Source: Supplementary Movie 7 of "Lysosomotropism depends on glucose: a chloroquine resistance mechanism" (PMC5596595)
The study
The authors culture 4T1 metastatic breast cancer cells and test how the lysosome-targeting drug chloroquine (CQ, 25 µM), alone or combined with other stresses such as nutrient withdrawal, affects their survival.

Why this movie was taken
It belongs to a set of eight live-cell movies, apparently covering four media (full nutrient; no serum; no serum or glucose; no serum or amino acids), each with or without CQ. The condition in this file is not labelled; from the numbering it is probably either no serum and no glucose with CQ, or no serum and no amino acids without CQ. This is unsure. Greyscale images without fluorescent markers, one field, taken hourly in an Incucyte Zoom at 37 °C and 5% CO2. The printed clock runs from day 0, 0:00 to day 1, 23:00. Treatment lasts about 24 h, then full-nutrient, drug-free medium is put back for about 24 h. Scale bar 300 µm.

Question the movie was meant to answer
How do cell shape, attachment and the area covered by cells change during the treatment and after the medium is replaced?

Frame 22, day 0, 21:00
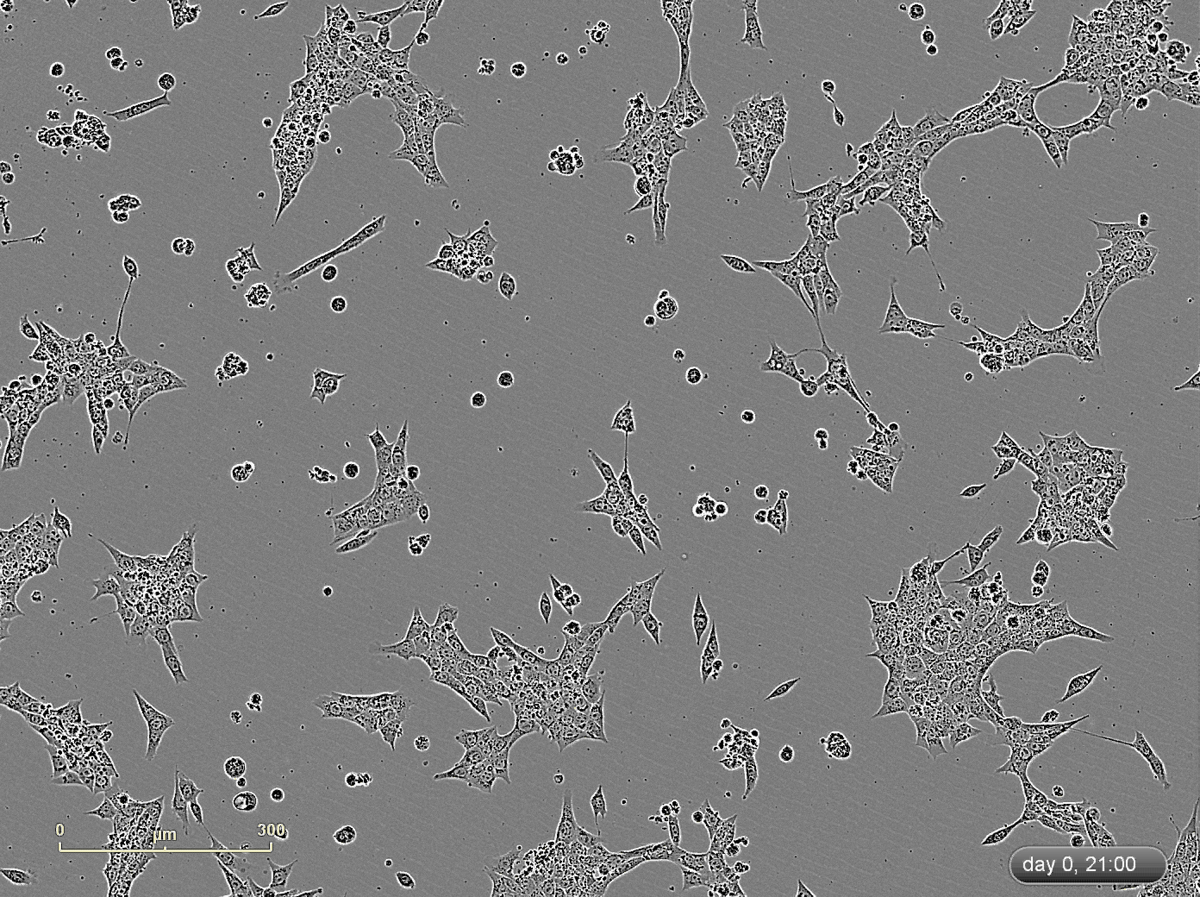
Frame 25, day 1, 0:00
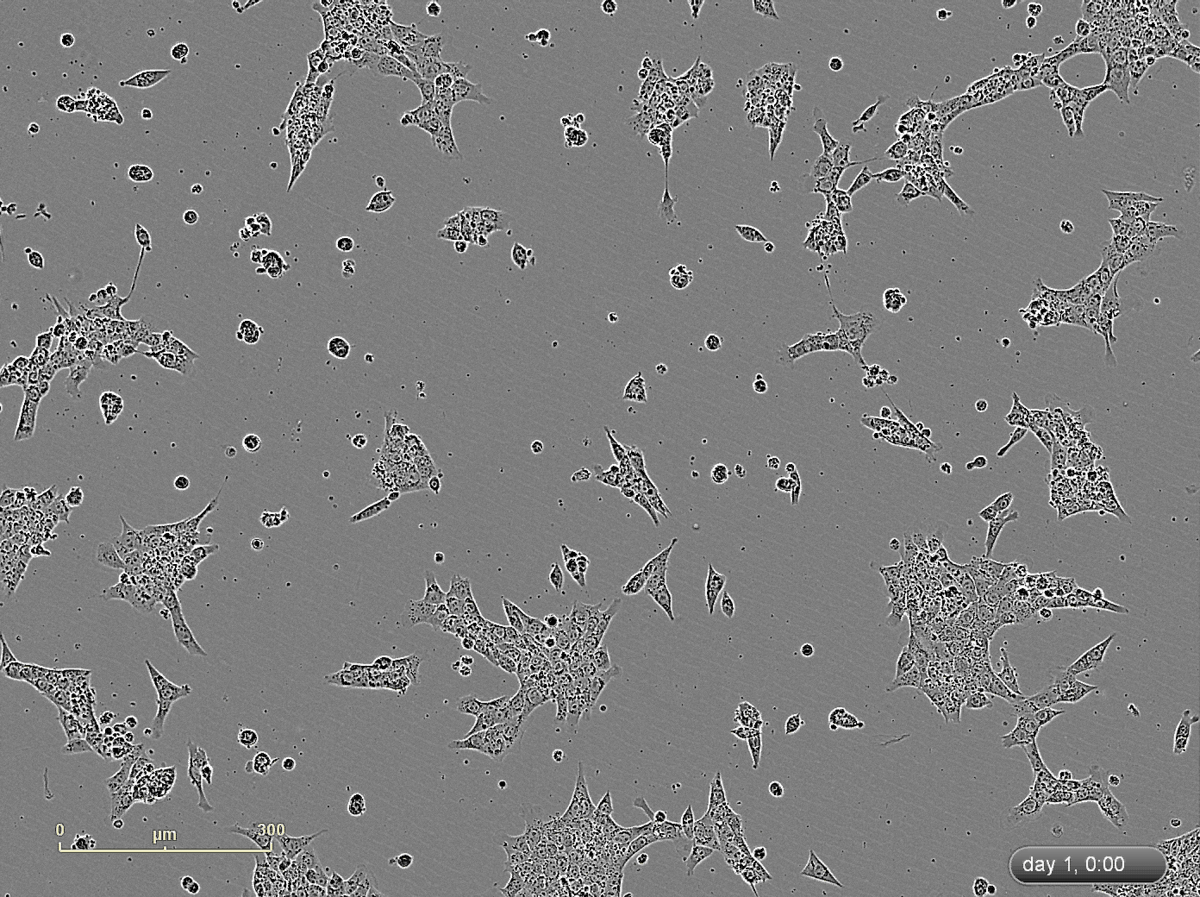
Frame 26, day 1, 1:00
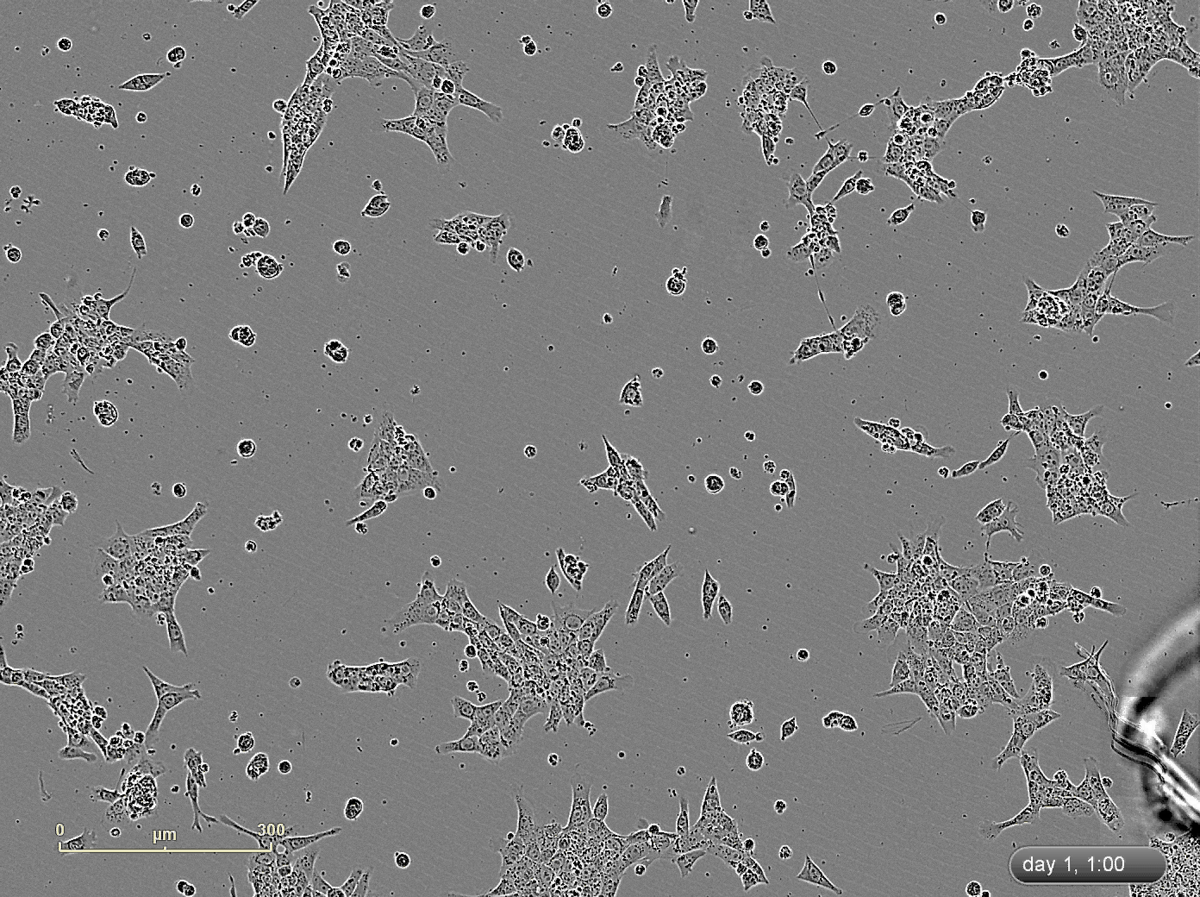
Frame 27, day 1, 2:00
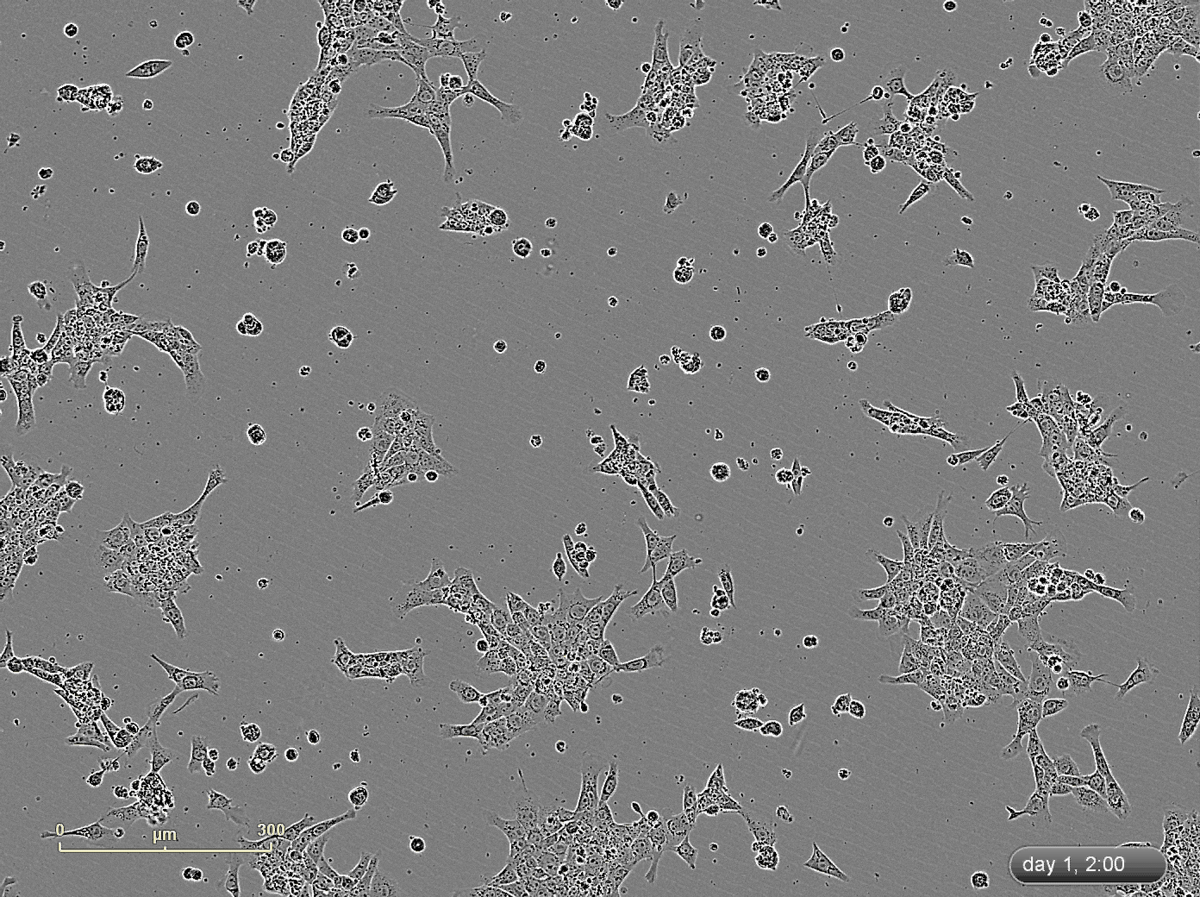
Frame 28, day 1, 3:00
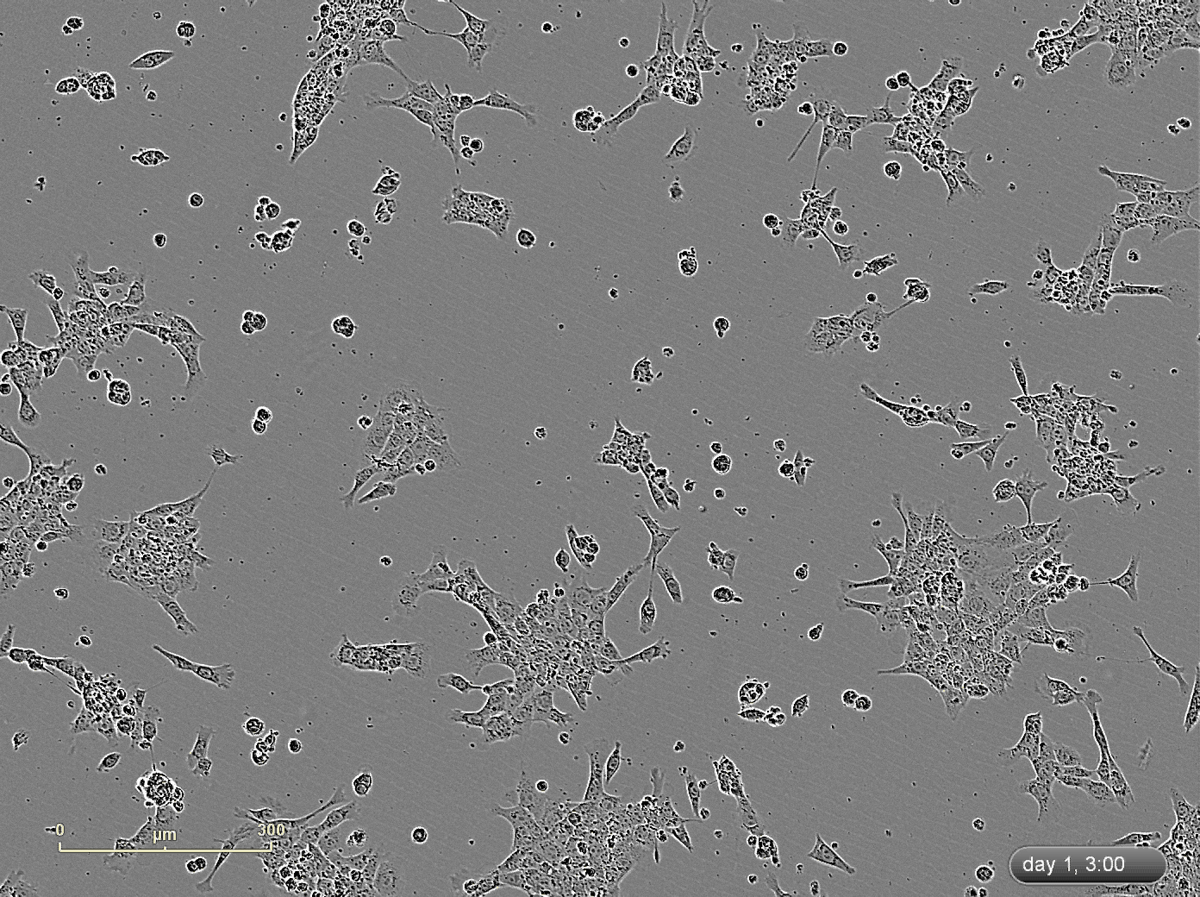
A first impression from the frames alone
Groups that ball up and look knobbly repeatedly respread, including many hours after refeeding. Frames: the far upper-left island balls up at about day 0 20:00-21:00. It is beaded again at day 1 17:00, regains flat cells at 18:00, splits by 20:00, and its lower half then elongates. The knobbly bodies above the granular mound at 17:00 are replaced by spindles at 18:00. Knowledge: actomyosin contraction can round and bleb living cells, and some cells survive after entering apoptosis. Inference: the repeated, late collapses suggest an unstable contraction-adhesion balance that outlasts the stress, or recovery from the start of apoptosis. A single irreversible death step fits less well. Neighbours crawling in could mimic recovery at hourly sampling.

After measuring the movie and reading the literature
Some shrunken cancer-cell clumps respread after refeeding
After chloroquine and starvation were removed, about three of nine shrunken clumps of breast cancer cells clearly flattened out again, but four did not, and repeated late collapse as a lasting after-effect could not be shown.

What could not be tested comes first. The frames are an hour apart with no nuclear or death marker, so no single cell can be followed through a collapse, and neither apoptosis nor contractility is measured. The untreated well has almost no isolated islands late on day 1, so the claim of a lasting after-effect has no clean control.

The movie is most likely chloroquine without serum and glucose. Cell cover falls from 0.36 to 0.28 by the medium change and then rises to 0.46; the authors plot this fall and rise in Fig. 4e and report recovery.

The first collapse and respreading is real for some groups. Among fourteen islands (thirteen chosen by size, plus the named upper-left one) I judged nine to have contracted. Three clearly respread in place, two are unclear because neighbours arrived, and four had not respread by frame 36. The upper-left island is compact at frames 25-28 and pushes out flat protrusions from frame 29. With chloroquine and no serum, none of nine collapsed islands clearly respread and one did so partly. These scores are mine, by eye and not blinded.

The repeated, late part is weak. The upper-left island does not recover a second time: its upper half stays beaded and its flat lower half splits off. The two granular strips I examined do not respread by frame 37. One small late cluster does pile up and flatten at frames 41-44, but an untreated island does something similar at frames 12-16, possibly through several divisions.

Counting sudden area losses does not settle it. Late on day 1 there are 8 in 54 island-hours here, like chloroquine alone (5 in 28) and chloroquine without serum (22 in 134). Against my reading, this is more than in the treatment phase of the same movie (11 in 434, p = 0.001), and the other two wells were also drugged. The untreated well gives 16 in 204 over the first 36 hours, not separable (p = 0.14). The measure also mixes contraction with splitting and missed the late recovery that I can see, so it is no proof of absence.

I favour mixed survival followed by ordinary crowding, division, death and migration (about 70%). Recovery from early apoptosis may contribute to the first respreading; it is known in other cells after washout, but is untested here. What is left as new is only a small per-island count for a recovery already published.

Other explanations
A. Contraction-adhesion instability outlasting the stress (about 10%). For: the late rise within this movie (p 0.001) and one short late cycle. Against: only 1 clear late cycle; the main named late case does not recover; a similar event occurs untreated; no excess over other movies can be shown. Not refuted.
B. Recovery from early apoptosis in some survivors of the first cycle (about 15%, can coexist with the best explanation). For: the upper-left clump sheds fragments before respreading; caspase-3 cleavage in CQ and CQ/no-serum cells. Against: the blot has no glucose-free lane; fragments and survivors may be different cells; untested here.
C. Immigration explains all flat cells (about 5%). For: seen at one strip, possible at 2 of 9 islands. Against: 3 of 9 respread in place.
D. Focus or drift artefact (under 5% for the first cycle). Halo fraction jitters between frames and stage jumps reach 28 px, but shape changes last several registered frames.

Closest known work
PMC5596595 (passages opened): same movie; population recovery plotted. New relative to it: only the per-island count (3 of 9 clear). PMC10329692 (passages opened; nearest other paper): shrinkage and blebbing in ethanol, then the same cells recover after washout, followed with death markers; differs in cell type, stress and labels. PMC5655817 (passages opened): anastasis, caspase-3-positive shrunken blebbing cells regain shape after medium change. PMC5310529, PMC6170572 (search abstracts only): anastasis. Nothing on repeated balling of 4T1 islands found, but searches 29 and 31 returned mostly irrelevant papers.

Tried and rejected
Bead/halo fraction as collapse index: focus jitter. Fixed-region areas: neighbours enter from about f30. One-to-one island tracking: few late island-hours; full recovery within 4 h found 0-2 times per quarter in every movie and 0 late here despite a visible case, so it cannot exclude late recovery. Seeded tracking of the upper-left island merges with neighbours. The body below the upper-left island that looks blebbed before refeeding and spreads by f38 was left out of the count because its identity across f24-25 is uncertain.

